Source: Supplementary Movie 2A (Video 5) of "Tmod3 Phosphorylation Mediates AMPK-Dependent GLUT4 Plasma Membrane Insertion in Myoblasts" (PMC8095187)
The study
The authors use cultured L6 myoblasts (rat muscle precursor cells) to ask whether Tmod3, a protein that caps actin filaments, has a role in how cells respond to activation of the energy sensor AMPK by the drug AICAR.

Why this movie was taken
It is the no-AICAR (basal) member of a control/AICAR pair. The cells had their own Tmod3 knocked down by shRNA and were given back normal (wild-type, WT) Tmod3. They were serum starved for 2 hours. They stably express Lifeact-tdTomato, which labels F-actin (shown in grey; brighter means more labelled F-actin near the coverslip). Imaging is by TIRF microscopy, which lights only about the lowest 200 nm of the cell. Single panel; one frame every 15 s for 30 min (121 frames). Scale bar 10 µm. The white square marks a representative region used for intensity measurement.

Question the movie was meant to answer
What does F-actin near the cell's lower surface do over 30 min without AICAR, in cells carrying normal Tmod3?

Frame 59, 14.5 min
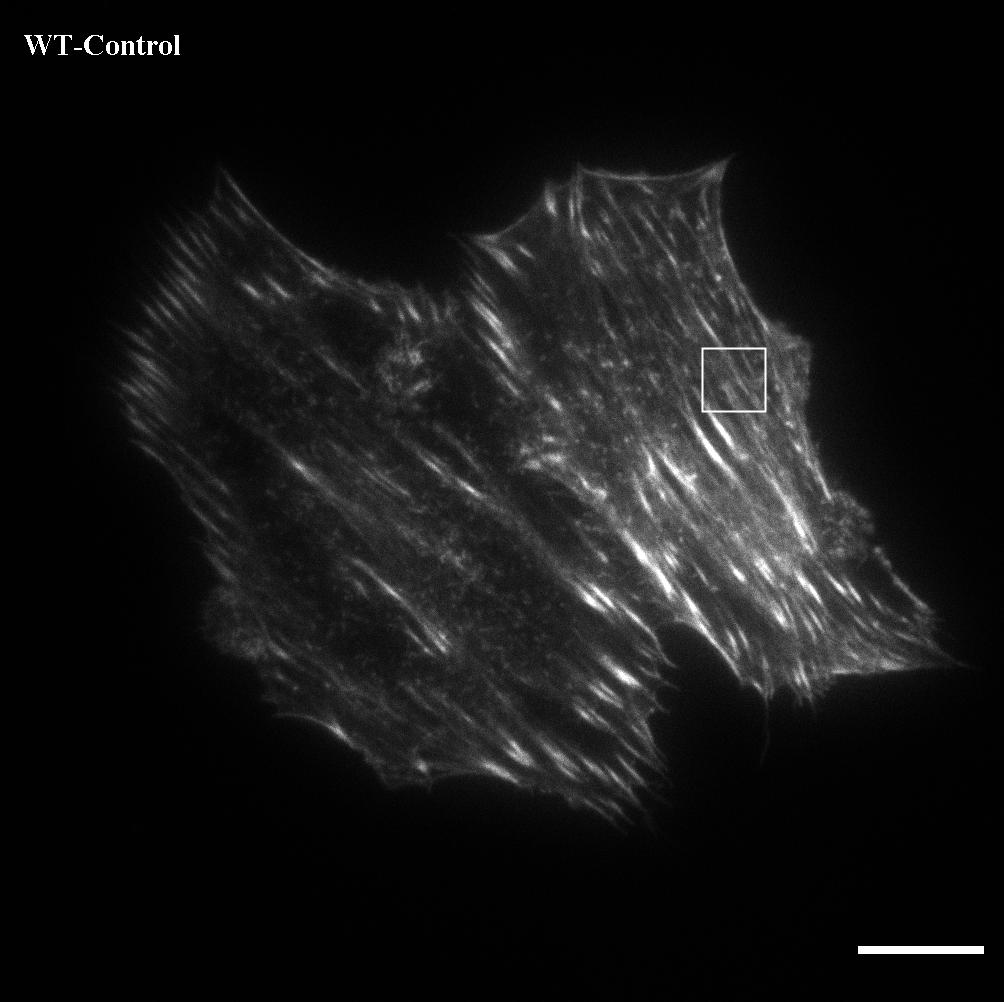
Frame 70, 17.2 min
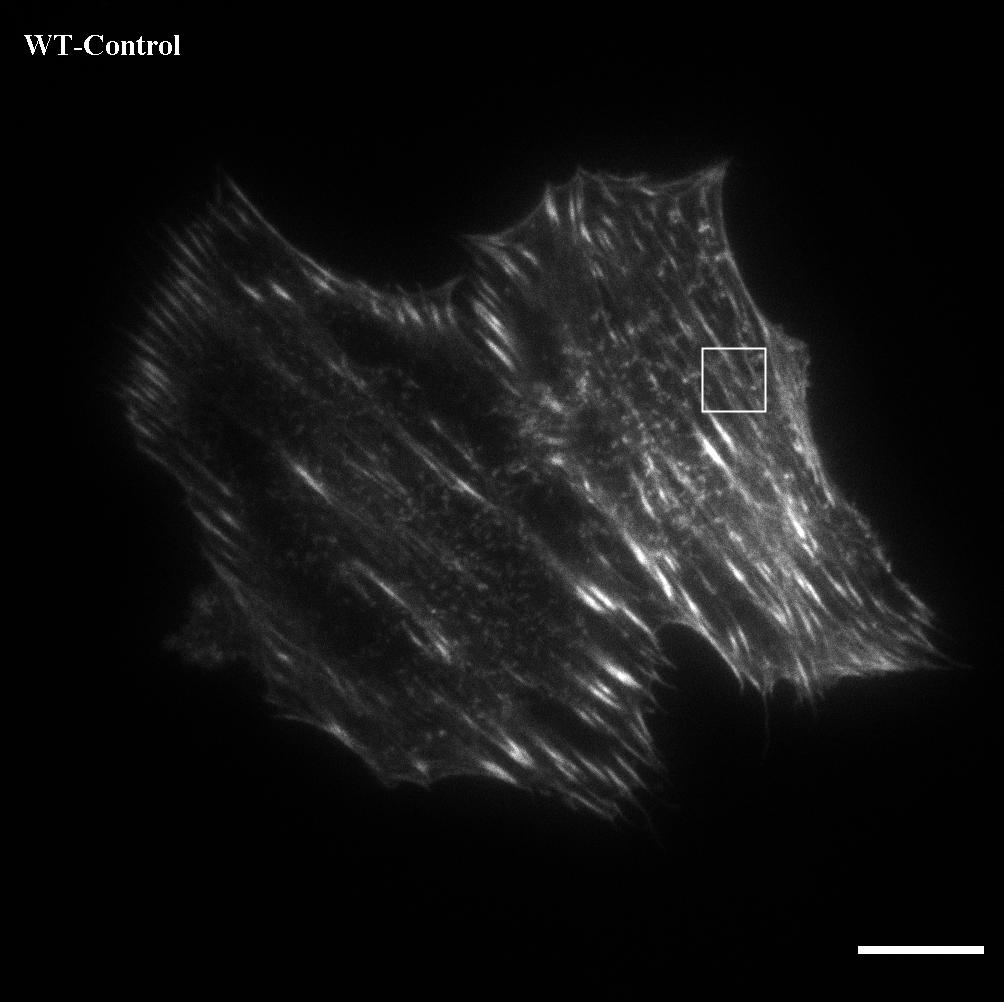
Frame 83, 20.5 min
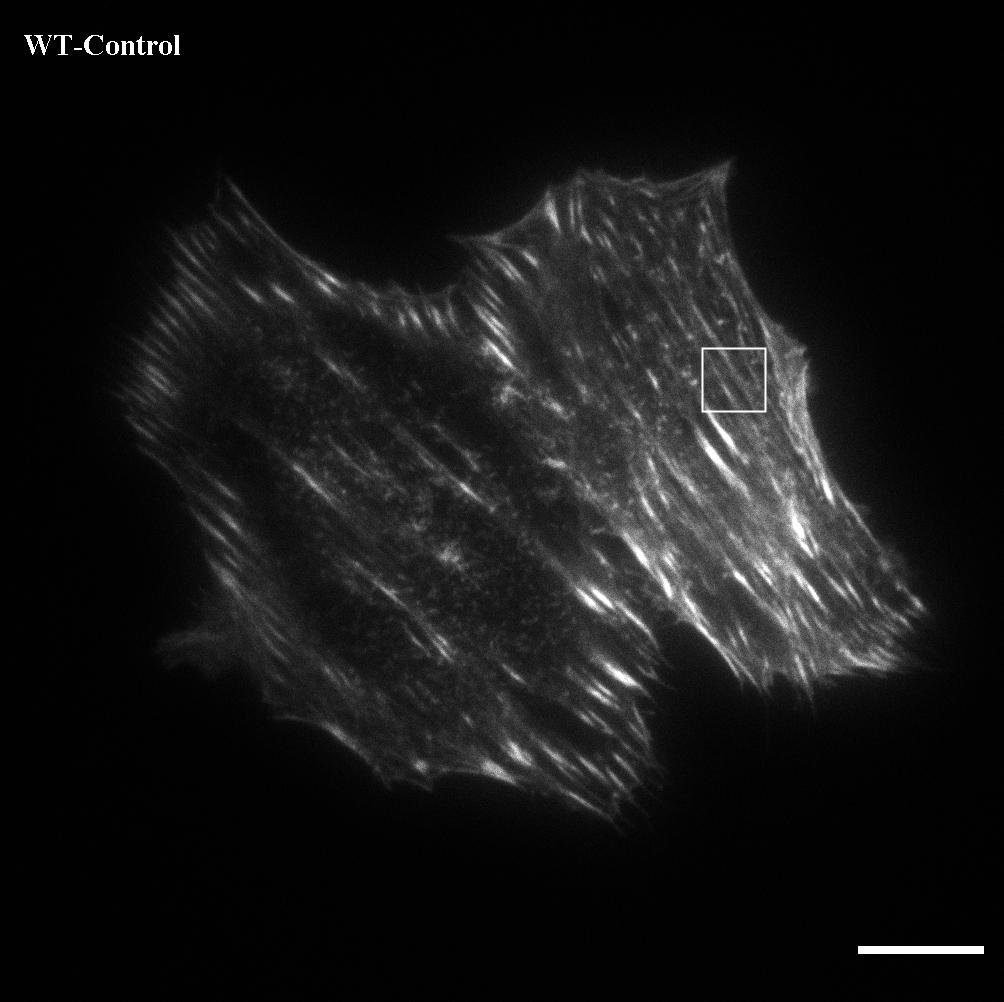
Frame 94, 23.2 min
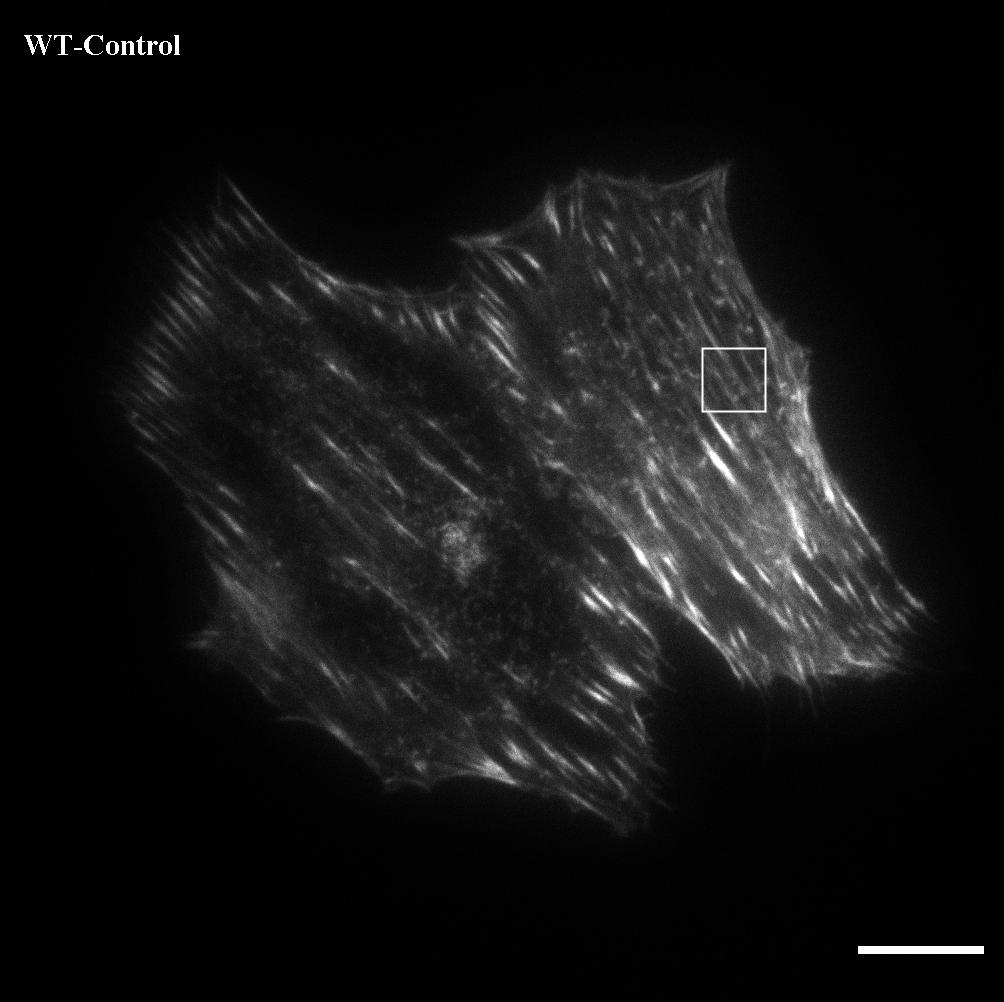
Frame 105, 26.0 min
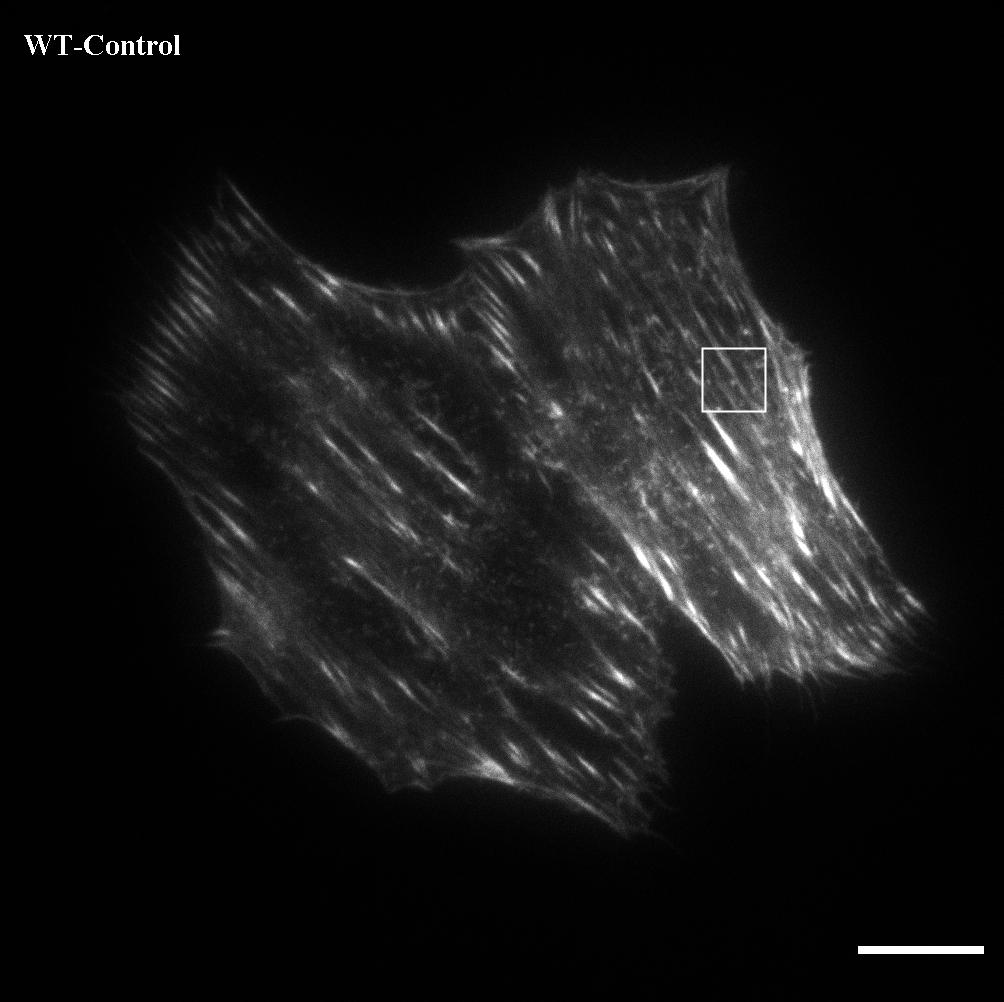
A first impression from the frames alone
Basal actin puncta return repeatedly, at intervals of very roughly 2.5-3 min. In the frames, mid-cell puncta and short curved filaments are dense near 17.0-17.2 min, sparse by 18.0, partly back near 19.5, sparse at 20.5-21.2, back at 22.0-22.2, thin at 23.0-24.0, back at 24.5-25.5, and conspicuous again at 27.2-28.2 min. The smooth haze and continuous bundles look clearest in between. The notes call this repeated assembly and loss, but the peaks seem nearly regular. Excitable or oscillating cortical actin is known in other cells. My inference is that this myoblast cortex cycles between a punctate and a smooth state, perhaps through Rho-family GTPase or Arp2/3 feedback. A rhythm in unstimulated cells would matter because single-time or endpoint intensity would sample its phase. Only about five peaks, judged by eye, support it, and focus flicker could contribute.

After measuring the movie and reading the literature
Actin dots come in irregular bursts, not rhythmically
In one resting muscle precursor cell, small actin dots on the underside thickened and thinned in about three bouts over 30 minutes, but counting them showed no 2.5-3 minute rhythm.

The reader saw actin puncta return in the brighter of two resting L6 myoblasts every 2.5-3 min and proposed a cortex cycling between punctate and smooth states. What is missing comes first: no inhibitor, second marker, replicate cell or longer movie is available, so mechanism is untested, and everything positive below rests on one cell.

The rhythm did not survive measurement. Autocorrelation at 2.25-3.25 min never beats autocorrelated-noise surrogates in the bright-cell windows, in the whole movie or in the named frames. On a grid of 49 overlapping windows, none is significant in the named frames and three over the full movie, about chance. The test finds a 10% sinusoid over 121 frames, a 20% one over 50 frames, and injected puncta cycling between 0 and 20 on a mean of 47; weaker or very local cycles could escape. In the reader's favour, the named peaks do hold more puncta than the named troughs (111 v 98, p=0.06), and mid-cell spot strength leans towards 2.5 min (p=0.08). The eye followed real ups and downs but over-read their spacing.

The puncta and their bouts are visible. In the lower window, counts rise from 7-17 to 32-35 around 7, 17 and 27 min, with a short extra peak at 9.5 min. Several measurements temper this. Excess variance is missing in one of four bright-cell windows and present in the dim cell. Fine texture is only 20-26% stronger in two bouts than in a quiet stretch. Counts do not follow whole-field brightness, but correlate weakly and negatively with bundle sharpness (-0.20) and dim-cell counts (-0.18), so optics may contribute. Haze and puncta are not significantly anticorrelated, so a two-state switch is unsupported. A directed travelling front is not established.

A 9-10 min recurrence is hinted at in two windows (p=0.02, 0.04, uncorrected), not in the other two (p=0.16), and in WT-AICAR only at p=0.12. Three cycles cannot set a period. Bouts appear in 1 of 5 other movies, the rhythm in 0 of 5; with one movie per condition this says nothing about Tmod3.

The best account is irregular, patchy ventral actin assembly, like the ventral F-actin spots and waves described in U2OS cells. Mitochondrial actin cycling could explain the moving clusters in the dim cell, but cannot be tested here. The source paper plots only mean intensity for this experiment (Figure 5, Supplementary Figure 5).

Verdict: bouts seen in one cell; the rhythm and its oscillator explanation not supported; low interest.

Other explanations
(1) True 2.5-3 min cortical oscillator: for, mild excess at the named frames (p=0.06) and a weak mid-cell strength band (p=0.08); against, no ACF or spectral peak and 0/49 windows. About 5%; a rhythm below about 10-20%, or very local, is not excluded.
(2) Slower recurrence of about 9-10 min: lower window peaks 7.25, 17.0, 26.75 min (ACF p=0.02), whole bright cell p=0.04, mid-cell p=0.16, upper p=0.16, all uncorrected, three cycles; WT-AICAR mid window peaks 7.75, 16.75, 26.75 min but p=0.12, its other windows p=0.72 and 0.30. About 8%.
(3) Mitochondrial actin cycling (14 min/cycle, 3.7 min steps): for, clusters appearing at successive sites in the dim cell; against, no mitochondrial marker, thin TIRF layer. About 15% for the bright-cell puncta.
(4) Optical: focus or local brightness changing the score. Against, discrete dots are seen by eye and counts do not follow whole-field brightness; for, weak sharpness correlation and a brightness-normalised score. About 5% as sole cause.
(5) Directed travelling front: plane fits to arrival time are poor (R2 0.14, 0.04, 0.18); only the third beats other time windows. Not established.
Rivals 2 and 3 could overlap with the best reading.

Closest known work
Nearest: PMC3206032 (opened, passages): spontaneous ventral F-actin spots and waves by TIRF in 60% of U2OS cells, lifetime >1 min, 1.6 um/min; also short-lived Arp2/3 puncta in the cell centre. Same: unstimulated, ventral, away from the edge. Left as new here: only the cell type (one L6 myoblast) and the irregular bouts of dots.
PMC5056443 (opened, passages): actin assembles on mitochondrial subpopulations in turn, 14.0 min/cycle, steps of 3.7 min, HeLa, also COS-7. Same: patchy, minutes scale. Differs: mitochondrial marker.
PMC7710677 (opened, passages): irregular Rho dynamics and, with raised GEF-H1, regular pulses in U2OS by TIRF. Differs: Rho and myosin sensors.
Not opened, abstracts only: PMC11378572, PMC10985548 (mast-cell actin waves); PMC11076292 (interphase mitochondrial actin wave).
Six searches showed no report of rhythmic cortical actin in L6 myoblasts.

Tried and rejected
2.5-3 min rhythm by ACF, spectrum, shift test on the reader's frames and a 49-window grid, with sinusoid and injected-puncta controls. Haze/puncta alternation. Synchrony with brightness. Planar travelling front. Same rhythm in five other movies. 8-12 min recurrence: suggestive only.

